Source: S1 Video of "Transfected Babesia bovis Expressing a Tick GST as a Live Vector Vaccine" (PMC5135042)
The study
The authors genetically modify Babesia bovis, a protozoan parasite that lives inside bovine red blood cells, so that it makes a tick protein (glutathione-S-transferase, HlGST), and test it in calves as a live vaccine against cattle ticks.

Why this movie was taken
It is part of the basic description of the transfected parasites, using their fluorescence to follow live parasites and red blood cells. The parasites are of the blasticidin-selected HlGST line (a mixed population), grown in vitro in bovine red blood cells. They carry a GFP-blasticidin deaminase fusion (green, marks transfected parasites) and the HlGST gene; HlGST is not labelled here. Single panel, filmed on a Zeiss Axioskop 40 fluorescence microscope with an Axiocam MR camera. The frames appear to combine a transmitted-light view of the cells with green fluorescence; the paper does not state this. No clock or scale bar is visible, and frame interval, duration and magnification are not given. Many frames are duplicates (about 489 distinct of 983).

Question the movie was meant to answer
How do the green fluorescent parasites and the red blood cells behave over time, and does anything change in their relationship?

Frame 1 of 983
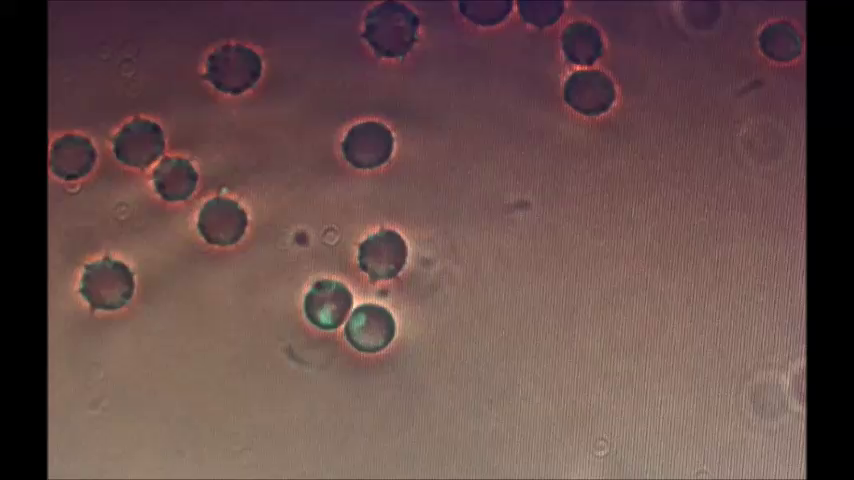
*Babesia bovis* is living inside bovine red blood cells here, and two of them, pressed against each other, each hold a transfected parasite. GFP-blasticidin deaminase is made by the parasite, because a mature red cell has no nucleus or ribosomes to express it. The compact bright patches inside these two cells therefore mark parasite bodies, while the fainter glow around them is probably out-of-focus fluorescence. The same fusion protein lets the parasite survive blasticidin. HlGST cannot be seen.

From other work, a merozoite invades a red cell, soon escapes its entry vacuole, and grows free in the host cytoplasm. It usually divides by binary fission into two daughters, which leave to invade new cells. The movie can test whether the parasites move, divide, exit or enter a neighbour.

At the start, both hosts are intact and round with smooth outlines, whereas many neighbours without a clear signal carry short spicules. This crenation is common in red cells under a coverslip, from drying, pH or glass contact, so I would not credit infection with the difference. A tiny bright speck touches the edge of another red cell; it could be a free merozoite or fluorescent debris, and only its later behaviour can help decide.

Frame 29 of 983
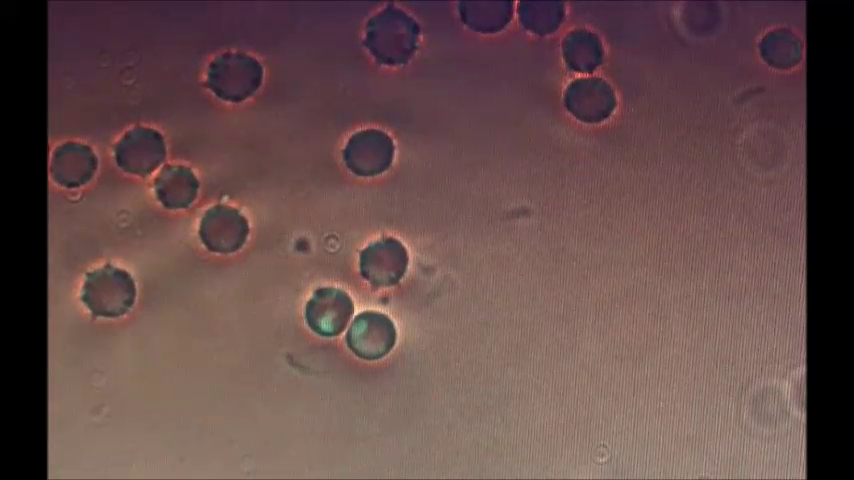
Both transfected parasites stay inside their original red cells, and neither divides, exits nor crosses to the touching neighbour. The bright patch in each host alters slightly in outline, looking more compact in one and dimmer in the other. This could be a parasite flexing or turning in the host cytoplasm, but a small focus change would look the same, so I would not call it movement yet.

The red cells are also stable. All of them shift together, along with the debris, so the stage or the whole preparation is moving rather than individual cells. The spicules on crenated cells keep much the same arrangement, which suggests these cells are neither rolling nor rapidly changing shape, and the two hosts stay smooth and in contact.

The speck travels with its red cell at the same point on the membrane, so it is probably attached. That fits a bound merozoite, but equally stuck debris or a membrane fragment; it has not entered.

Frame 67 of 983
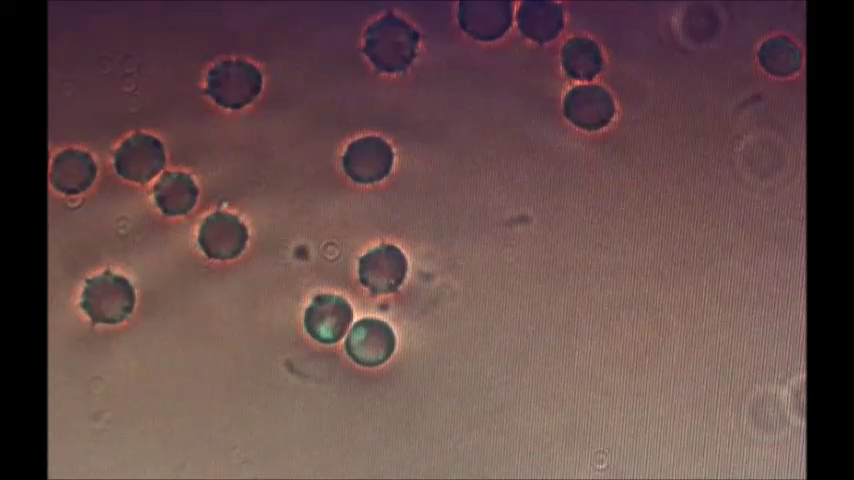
The relationship between parasite and host holds steady: each transfected *Babesia* stays inside its own red cell, with no division, exit or transfer where the two hosts touch. The GFP-blasticidin deaminase patch keeps its place within each host, and its small changes in brightness are no larger than the flicker between neighbouring frames. That weakens the idea that the earlier outline change was a parasite flexing. It doesn't show the parasites are inactive, since growth and DNA replication would be invisible here, and division is known to take far longer than a brief recording would capture.

The red cells continue to drift together with the debris, keeping their spacing and spicules. I called both hosts smooth, but one has a small dark indentation or spot at its edge, which persists and cannot be identified from this view.

The speck remains on the same red cell's surface without reorienting or entering, so there is still no sign of active invasion.

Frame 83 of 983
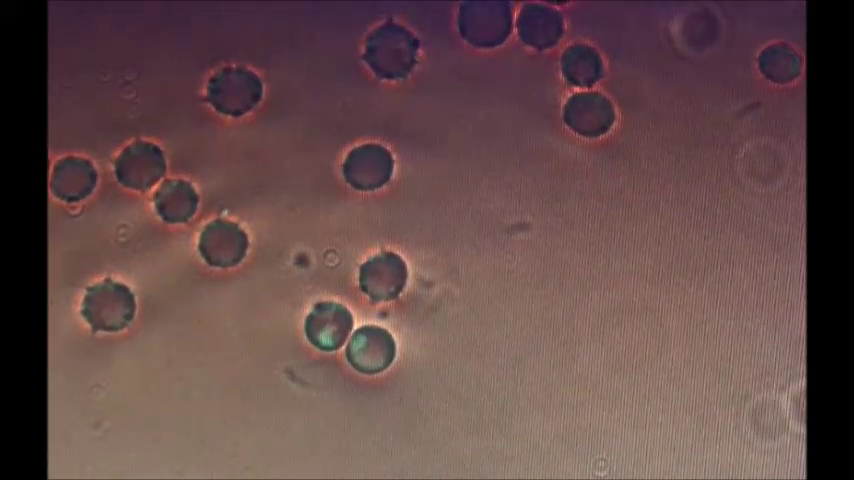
Both transfected *Babesia* remain settled inside their original red cells, with no division, exit or transfer across the contact between hosts. The GFP-blasticidin deaminase stays concentrated in a patch within each host, and its slight changes in sharpness are again no more than flicker. Neither host collapses or bursts, so the membrane changes that would release daughter merozoites have not visibly begun.

The only clear motion is a shared drift. Red cells, out-of-focus cells and debris all shift by about the same amount, which favours movement of the stage or camera over fluid flow or cell motility. The crenated cells keep their spicules, so their membranes are neither recovering nor visibly crenating further.

The speck still sits at the same point on its red cell. In earlier live imaging, *B. bovis* merozoites glided with the apical end forward and entered without a clear reorientation step (PMC3323635), so lack of turning says little. The lack of entry leaves stuck debris or a stalled parasite both possible.

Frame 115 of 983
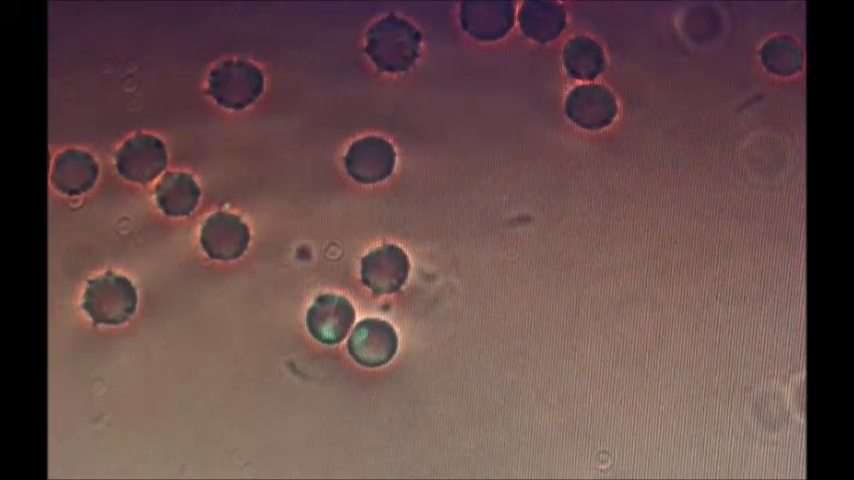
Both transfected *Babesia* stay lodged in their original red cells, and nothing in the parasite-host relationship changes. Each GFP-blasticidin deaminase patch keeps its place relative to the contact between the hosts, so neither the parasites nor the hosts visibly rotate. One patch looks rounder at moments, but out-of-focus debris also sharpens a little over this interval, so a slight focus shift explains that better than a parasite changing shape.

The shared drift reverses: cells and debris first move slightly one way, then back past their starting point, with spacing unchanged. A reversal common to everything strengthens the case for stage or camera movement over steady flow. The red cells are probably resting on the glass, which would also fit their fixed spicules.

The speck stays at the same point on its red cell through the reversal, so attachment is now more likely than chance overlap. Attachment alone does not identify it as a merozoite, and it shows no entry.

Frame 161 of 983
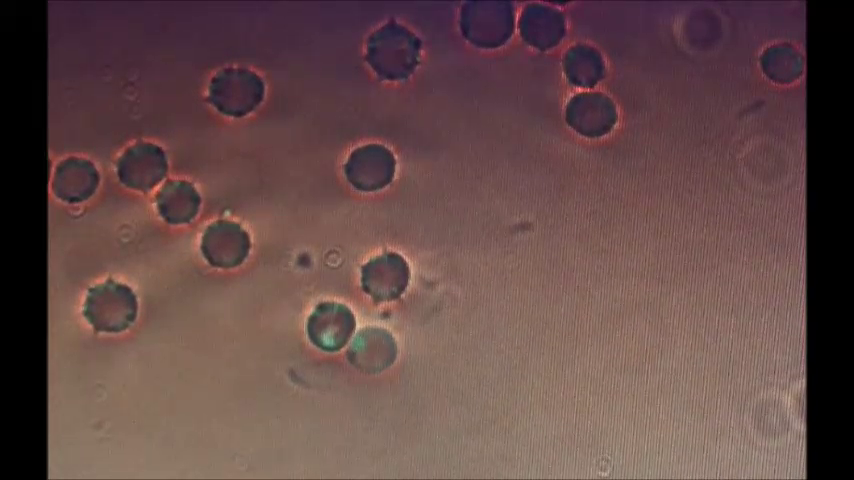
One infected red cell abruptly lyses, and it fails first on the face beside the other infected cell. The membrane bulges outward next to the contact and the dark rim weakens most there; within about ten more frames, at the end of the interval, the whole cell pales to a ghost. Much of its haemoglobin has probably escaped through a local breach, bringing its refractive index closer to that of the medium. The touching host and all other cells keep their contrast, so a focus change cannot explain it. The ghost keeps about the same diameter, so the membrane has opened rather than shattered.

The GFP-blasticidin deaminase patch shifts slightly toward the bulge, by about a twentieth of the cell's diameter, and stays there, smaller and less distinct. I see no daughter leave or enter the neighbour. In *B. divergens*, egress often starts with the parasite deforming its host from within, and escape follows within seconds (PMC12872469). A bulge beside the parasite could therefore be the start of egress, but light damage or osmotic rupture of a weakened host would look similar. I saw no swelling before the bulge appeared.

The other parasite remains enclosed, and the speck still has not entered its cell.

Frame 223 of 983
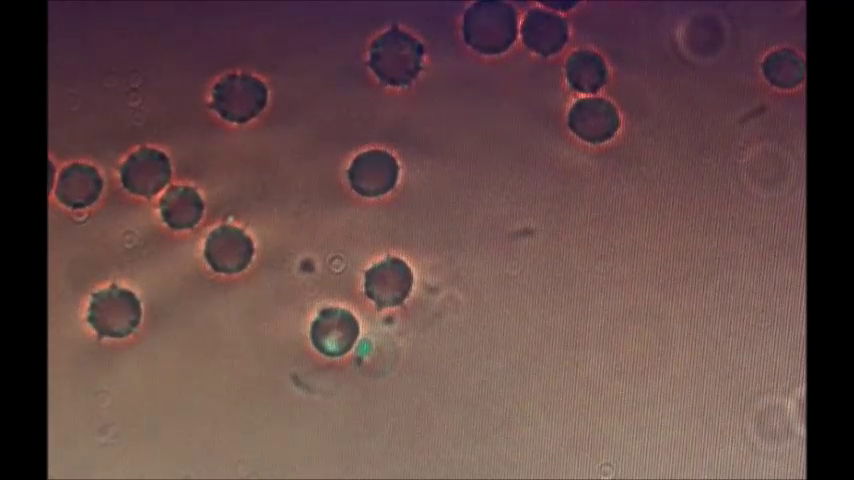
The lysed host goes on emptying, fast at first and then slowly, until only a faint outline of its membrane remains. Haemoglobin is probably still draining through a permeabilised membrane. A weak tint across the ghost fades too; it could be residual haemoglobin or some leaked GFP.

The *Babesia* does not disperse with its host's contents. Its GFP-blasticidin deaminase becomes a sharper, compact body, probably because less haemoglobin and glow now obscure it. A soluble protein held so tightly suggests the parasite's own membrane is intact, though that doesn't prove it is alive. It stays at the ghost's edge near the contact, and I cannot tell whether it is inside or stuck outside. A small dark body also becomes visible beside it, unlabelled and unidentified.

The neighbouring host keeps its haemoglobin and its parasite, with no sign of entry. The speck on the distant red cell also stays put.

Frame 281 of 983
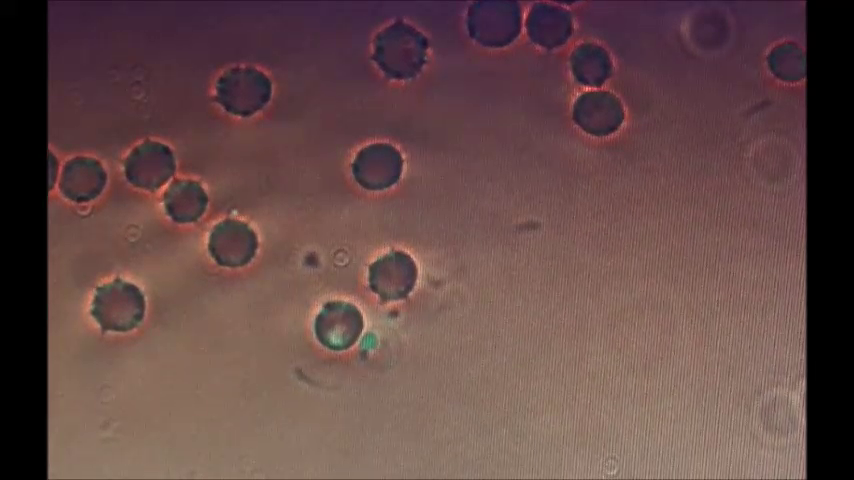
The lysed host has almost finished emptying. Its already faint outline fades a little more, so only a trace of the ghost remains beside the exposed *Babesia*, with most haemoglobin gone and little refractive difference left across the membrane.

The parasite keeps its compact GFP-blasticidin deaminase signal without obvious dimming, so it is still retaining its cytoplasmic protein, though this does not establish that it is alive. It holds the same position against the neighbouring host through another shared drift. A free body this small would be expected to jitter or diffuse away, so it is probably held by ghost membrane, the neighbouring cell or the glass. Neither gliding nor reorientation toward the intact red cell is visible, which gives no support to active egress followed by invasion. The small dark body stays beside it, still unidentified.

The neighbouring host stays intact around its own parasite, so one host's lysis has not visibly spread by contact. The distant speck remains attached without entering.

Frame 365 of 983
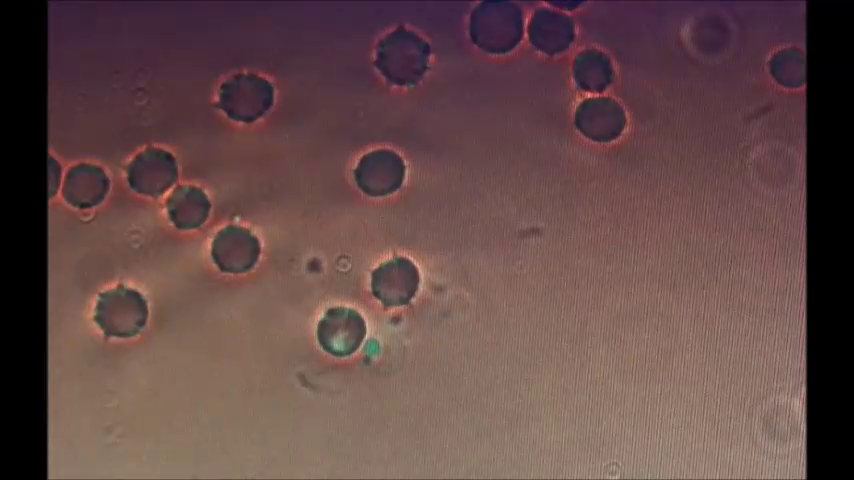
The exposed *Babesia* has reached a standstill. It stays against the neighbouring red cell without gliding, dividing or entering, and its GFP-blasticidin deaminase remains concentrated in one compact body. Its membrane is therefore probably still holding the protein in, although a recently dead parasite might do so for a while.

Its shape also bears on why the host lysed. From other work, *B. bovis* normally leaves as slender, pear-shaped merozoites after dividing into a pair. This body looks single and roughly round, which fits a host that ruptured early, or a parasite that rounded up under stress, better than normal egress. An end-on view or two unresolved daughters could look the same, so this is only a lean.

Nothing further is visibly lost from the faint ghost. The neighbouring host keeps its haemoglobin and its own parasite, and its edge spot persists. The distant speck stays attached without entering, and the only clear motion is another drift shared by all cells.

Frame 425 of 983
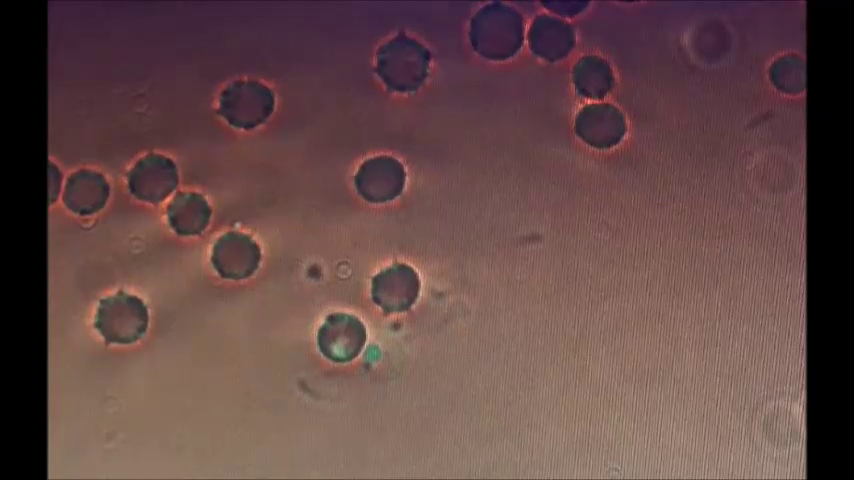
The exposed *Babesia* and its intact neighbour remain in a stable standoff. The compact GFP-blasticidin deaminase body holds its place against the neighbouring red cell, with no gliding, division or entry. Its slightly less regular edge is no larger than the flicker between frames, so the parasite is neither clearly changing shape nor leaking its contents.

The lasting stability of the other cells helps narrow the cause of the lysis. The spiculed red cells are not swelling, which argues against a generally dilute medium bursting cells, although crenation can have other causes. The second infected host has survived the same illumination with its parasite enclosed, so infection plus light has not been enough to rupture it so far. Something particular to the lost host, such as parasite stage or a weaker membrane, probably mattered, but one lysis cannot settle this.

The distant speck remains attached without entering, and all cells share another slight drift.

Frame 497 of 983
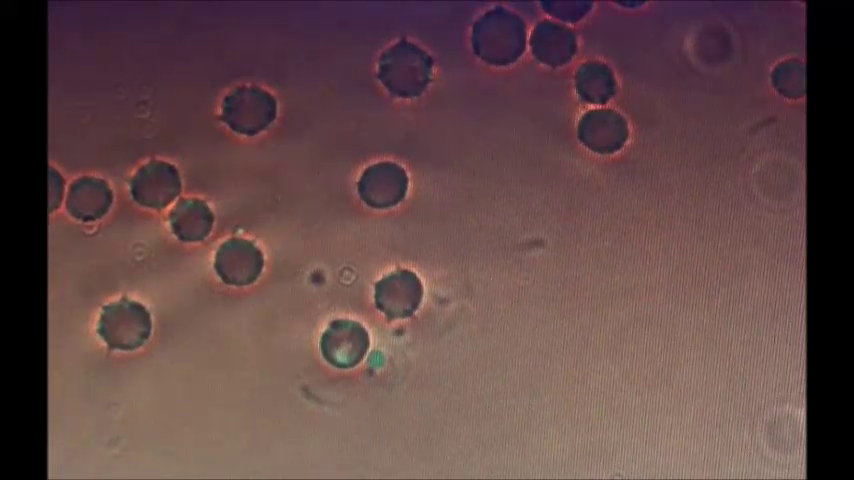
The standoff continues: the exposed *Babesia* does not enter the intact neighbouring red cell or leave its side, and that host keeps its haemoglobin and its own enclosed parasite. Through the shared drift back and forth, the free body keeps nearly the same spacing from this host and from the small dark body beside it, so all three are probably held together or stuck to the glass.

The GFP-blasticidin deaminase is slowly dimming: the exposed body has lost about 15% of its signal since its host emptied, and the enclosed parasite about the same over that time. Loss at one rate inside and outside a red cell points to bleaching by the excitation light rather than leakage, so the exposed parasite's membrane still seems to hold the protein. That shows retention, not activity.

Failure to enter this neighbour is weak evidence of damage, because free *B. divergens* merozoites were not seen to invade cells already parasitised (PMC6148197). This parasite may be too immature, damaged or dead to invade, or the wrong cell may be beside it; the frames cannot separate these. The distant speck also remains attached without entering.

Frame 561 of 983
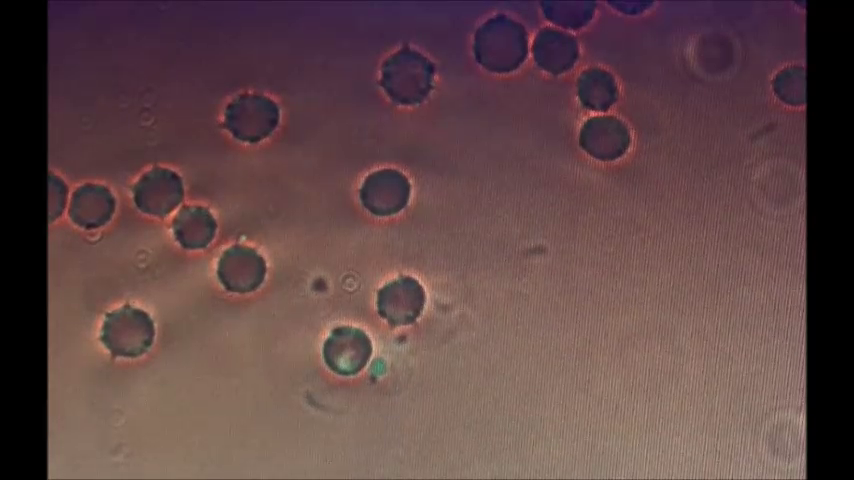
Neither parasite changes its relationship with the red cells. The exposed *Babesia* stays beside the intact neighbouring host without gliding, dividing or entering, and that host keeps its haemoglobin and its own enclosed parasite. Beneath the flicker between frames, the GFP-blasticidin deaminase signal continues its slow decline in both parasites, which fits continued bleaching better than a leak from the exposed one. The enclosed parasite's persistence shows that its host is still holding together, but not whether it is growing.

The small dark body moves with the exposed parasite through the shared drift, so it probably remains attached nearby. From other work, *Babesia* does not form the haemozoin pigment made by malaria parasites (PMC13759094), so this is unlikely to be pigment left behind by the lysed host; membrane remnant or debris is more plausible.

The distant speck also remains on its red cell's edge without entering, and the spiculed cells keep their shapes.

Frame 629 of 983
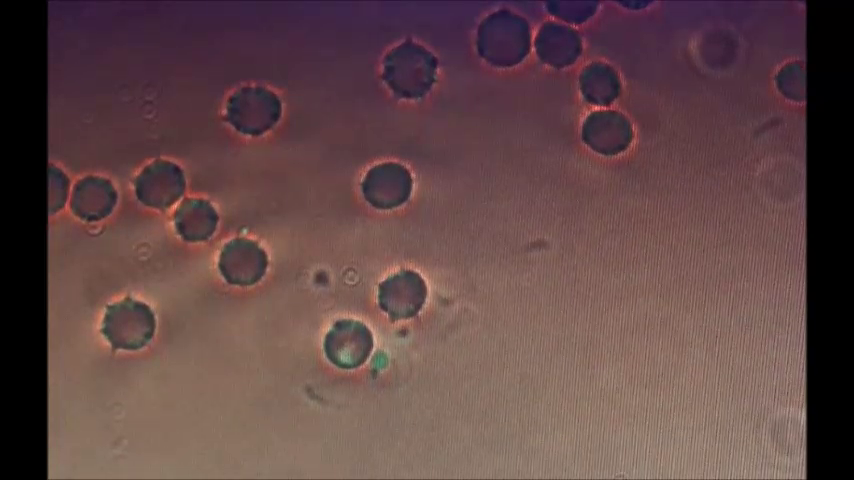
The system did not visibly change. The exposed *Babesia* stays at the same distance from the intact neighbouring host and keeps its compact GFP-blasticidin deaminase signal, without gliding, dividing or entering. That host also keeps its haemoglobin and its enclosed parasite, and the small differences in its edge spot are within the flicker between frames. All the red cells and debris drift together, mostly late in the interval, so this is not cell movement.

The continued stillness makes productive egress less likely as the reason for the first host's loss. From other work, *Babesia* multiplies only inside red cells, and free merozoites lose their ability to invade with time. An exposed parasite that does not re-enter is therefore probably at a dead end, even while its membrane still holds protein. Without a time scale, I cannot say whether that window has passed. The distant speck also remains attached without entering.

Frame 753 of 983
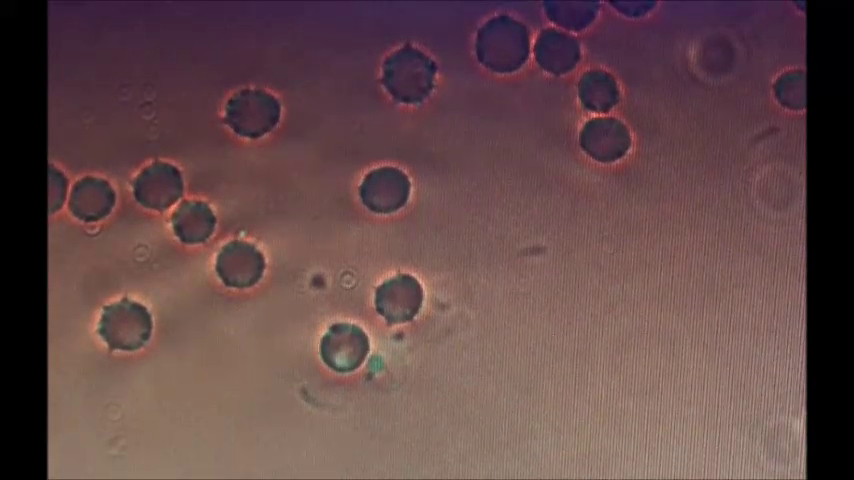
The exposed *Babesia* still makes no progress toward a new host. It stays beside the intact infected red cell and the small dark body, without gliding, dividing or entering. Its GFP-blasticidin deaminase is still one compact body but has faded by more than a quarter since its host emptied; the enclosed parasite has faded about as much, so bleaching remains the likely cause. The exposed body also looks a little broader than just after lysis, perhaps because it is rounding up or swelling, though a dimmer signal makes its edge harder to judge. The neighbouring host keeps its haemoglobin and the parasite inside it, so loss of the first host has still not been followed by a second lysis.

The shared motion now includes a slight turn: cells on one side of the field move further than those on the other, while their arrangement and spicules are preserved. Out-of-focus bodies follow the same turn, so the slide or camera probably rotated slightly, rather than fluid carrying the cells. The exposed parasite and the distant speck turn with them, which fits bodies stuck in place and gives neither any sign of independent motility.

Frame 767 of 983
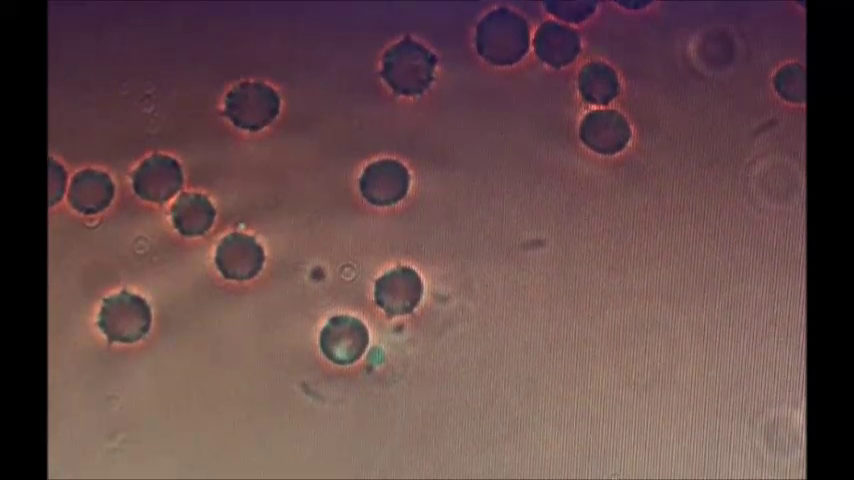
The system did not visibly change. The exposed *Babesia* stays just outside the intact infected red cell, without gliding, dividing or entering, and its GFP-blasticidin deaminase remains in one compact body. The enclosed parasite also keeps its signal inside a host that retains its haemoglobin. That host's edge spot looks a little less distinct, but it varies this much between neighbouring frames, so I would not read it as a membrane change.

The red cells, debris and exposed parasite all shift smoothly in one direction by nearly the same amount, with spicules and spacing preserved. This is again movement of the preparation or camera. The distant speck travels with its red cell and does not enter.

This short interval adds only that both parasites still retain their protein; it cannot show whether the exposed one is alive or the enclosed one is growing.

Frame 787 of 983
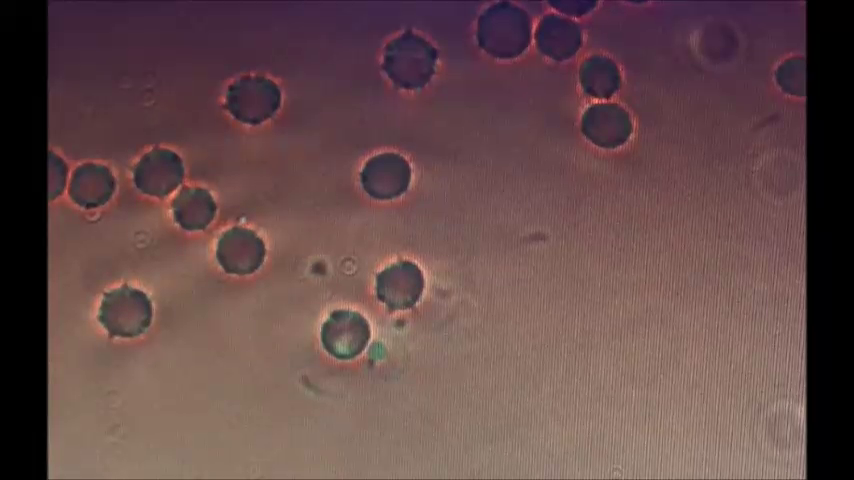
The system did not visibly change. The exposed *Babesia* remains beside the intact infected red cell without gliding, dividing or entering, and its GFP-blasticidin deaminase stays in one compact body. The neighbouring host still holds its haemoglobin and its own parasite, whose signal varies only within the flicker between frames. That host's edge spot looks distinct again, which supports treating its recent softening as an imaging fluctuation rather than a membrane change.

All the cells and debris drift together by a small, similar amount, with spicules and spacing preserved, so the preparation or camera is moving. The distant speck stays attached to its red cell and does not enter. The result so far is continued protein retention in both parasites, with no new contact or invasion.

